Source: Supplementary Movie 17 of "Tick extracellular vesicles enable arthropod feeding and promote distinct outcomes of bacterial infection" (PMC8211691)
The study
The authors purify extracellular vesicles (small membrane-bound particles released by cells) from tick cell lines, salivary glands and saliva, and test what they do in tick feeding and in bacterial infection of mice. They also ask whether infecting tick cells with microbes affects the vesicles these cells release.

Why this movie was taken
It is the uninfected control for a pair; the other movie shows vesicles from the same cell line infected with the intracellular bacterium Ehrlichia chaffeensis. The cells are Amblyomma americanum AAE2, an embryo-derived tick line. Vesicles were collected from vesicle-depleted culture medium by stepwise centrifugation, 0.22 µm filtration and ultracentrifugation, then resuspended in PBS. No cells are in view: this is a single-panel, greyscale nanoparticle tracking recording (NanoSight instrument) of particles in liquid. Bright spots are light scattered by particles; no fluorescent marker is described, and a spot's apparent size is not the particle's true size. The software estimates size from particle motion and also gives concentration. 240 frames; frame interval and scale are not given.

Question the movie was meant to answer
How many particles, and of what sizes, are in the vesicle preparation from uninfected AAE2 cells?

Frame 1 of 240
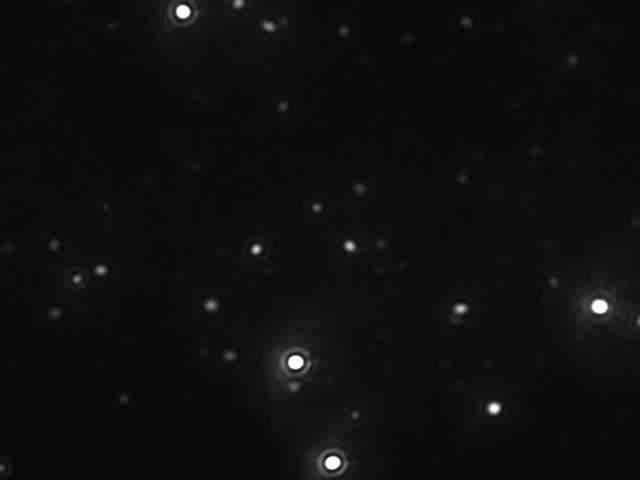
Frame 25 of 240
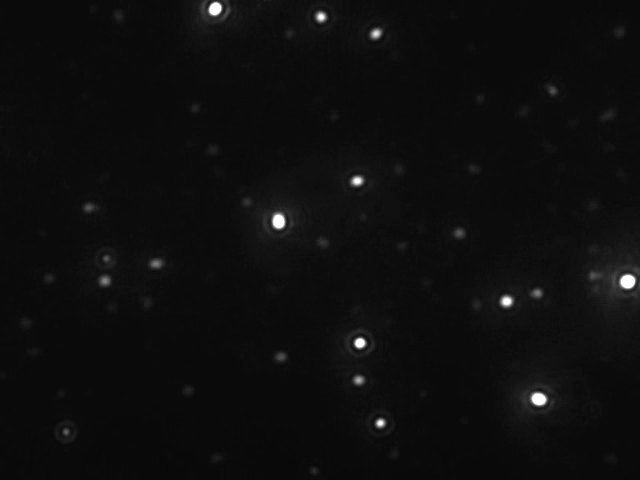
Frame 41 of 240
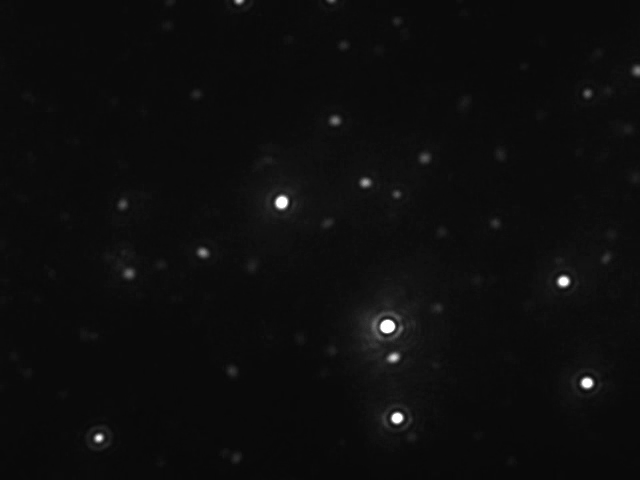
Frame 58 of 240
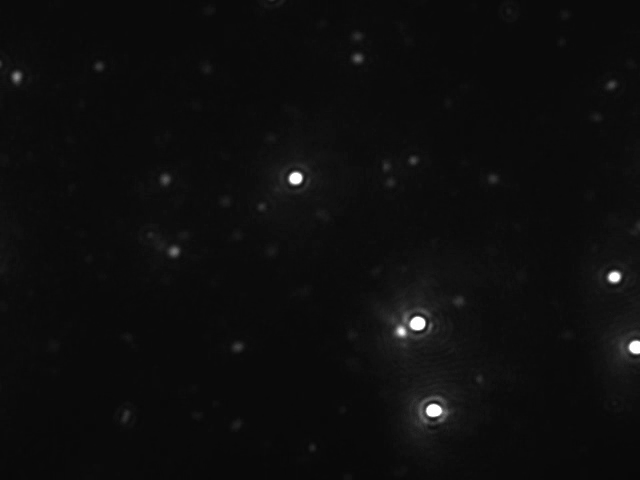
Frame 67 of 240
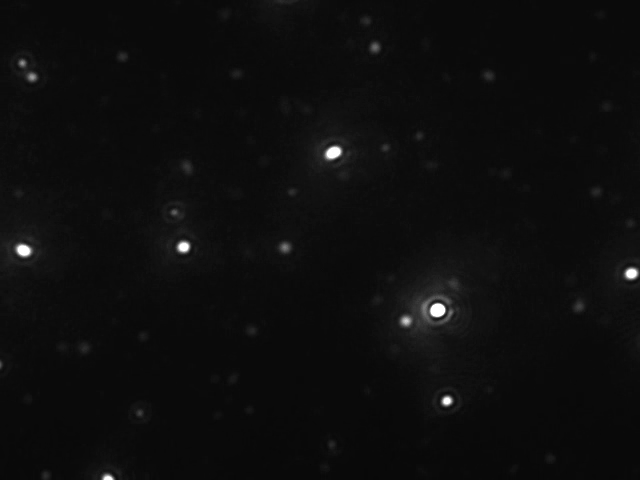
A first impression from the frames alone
One intense particle seems to keep a companion for over half the movie. Read across the sheets, the lower-central intense particle of frame 1 appears to be the right-hand intense particle of frames 103-130. The notes treat the early and late companions as unrelated. A faint particle lies within a few spot-widths of it in nearly every sampled frame from 1 to 84: below it at first, then on its left from about 58. One is there again on the left from 103 to 130. The spacing opens and closes repeatedly but stays bounded, whereas freely diffusing neighbours should separate over time. A bounded, non-rigid spacing could mean a flexible tether, such as extracellular DNA or a protein strand from the cell culture. Chance replacement by new neighbours is the main alternative: the faint population is dense, and the companion is not clear around 89-96.

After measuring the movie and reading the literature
Lasting particle companion fits ordinary random motion
A fainter particle really does stay near one bright particle for over half the recording, but untied particles moving as their neighbours do would stay that close about one time in ten, so a connecting strand is not needed, although a very slack one cannot be excluded.

First, what is missing or went against the conclusion. The decisive experiment, repeating the recording with nuclease or protease, cannot be run here. The motion test has little power against a very slack tether. At lags of 10-20 frames the pair spread less than most unrelated pairs (11th percentile here, 18th-28th in Movie 18), and 0 of 17 seeded bright pairs in Movie 18 stayed as long.

The observation itself holds, for one pair in one movie. The intense particle of frame 1 is the right-hand particle of frames 103-130. A second spot can be linked to it in 131 of 131 frames, with a competing spot in only two. It sits below the primary, touches it around frames 54-58, moves to its left, and touches again from 112. It dims about five-fold in frames 75-99, most simply a move out of focus (inferred), so its identity is least certain there. After about 133 it cannot be followed reliably.

Does staying close mean being tied? The reader asked for squared relative displacement against lag. It rises from 38 px2 at lag 1 to about 1600 at lag 60, where unrelated pairs have a median near 1850. In matched 131-frame windows the lag-60 value sits at the 67th percentile of 9 pairs here and the 54th of 39 pairs in Movie 18. The strongest control takes the real relative motion of those unrelated pairs and starts it at the focal spacing. They stay within 51 px for the whole time in 8.3% and 9.6% of placements, and 19 of 48 pairs do so in at least one direction. Simulated free pairs give 9-22%. This is roughly a one-in-ten event, in a pair picked by eye because it stayed together. The slight inward tendency at large spacing is what that choice alone produces. The primary is also a slow mover that kept another bright neighbour for 110 frames.

What is seen is a persistent neighbour; what holds it near, if anything, is untested. The paper uses this recording only for size and concentration (Supplementary Fig. 10b), and the parts read report nothing on linked particles. DNA outside vesicles is known in comparable preparations, so a tether is conceivable. The nearest opened paper on the method describes the same Brownian motion without pair analysis. The reasonable conclusion is ordinary neighbours in a shared drift.

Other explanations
1. Loose flexible tether (DNA, protein or membrane strand), about 0.08. For: bounded 2D separation; low MSD at lags 10-20. Against: no low MSD at lag 60, and no strand visible. Power is poor: simulated loose tethers give a lag-60/lag-5 MSD ratio at or above the observed 9.1 in 19-35% of runs, against 56% for free pairs, so it is not excluded. A short or stiff tether was not simulated.
2. Chance replacement by successive neighbours, about 0.06 for frames 1-131. For: dim frames 75-99; other bright particles often have some spot within 20-51 px. Against: no gap and 2 of 131 ambiguous frames. Likely after 133.
3. Optical ghost or ring of the primary, about 0.01. Against: direction and spacing change independently, and the spot shows its own ring in frames 21-35.
4. Attraction between particles: no direct test; no inward step at 9-40 px separation.

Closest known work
Nearest opened: PMC11477862 (keyword passages), a review stating that NTA follows each particle's Brownian motion, that scatter mode cannot tell EVs from protein aggregates, and that particles can overlap. Same: method and type of motion. Differs: no pair analysis.
PMC8977970 (opened at keyword passages): naked or non-vesicular DNA is abundant in EV preparations pelleted from culture medium, and some EVs carry external DNA. It makes a DNA tether conceivable; the passages read show no two vesicles joined by a strand.
Not opened, abstracts only: PMC4490561, beads-on-a-string protrusions of apoptotic monocytes; PMC6187709, surface-tethered beads on DNA.
Left as new: only one measured example of a long-lasting neighbour pair in an NTA movie, with motion expected of free particles.

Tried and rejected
A simple linker broke tracks at diffraction rings. A first path search jumped onto the second bright particle, then onto a ring or another dim spot; tracking relative to the primary replaced both. Survival curves from general tracks were shortened by track breakage. Seeded tracking in this movie gave only 3 pairs, one probably the focal pair itself, so the real-motion control was added. A 161-frame stay from the automatic tracker is not claimed because paths after 133 disagree. An early comparison only with simulated free pairs at lags 60-100 hid the low values at lags 10-20; these are now reported.

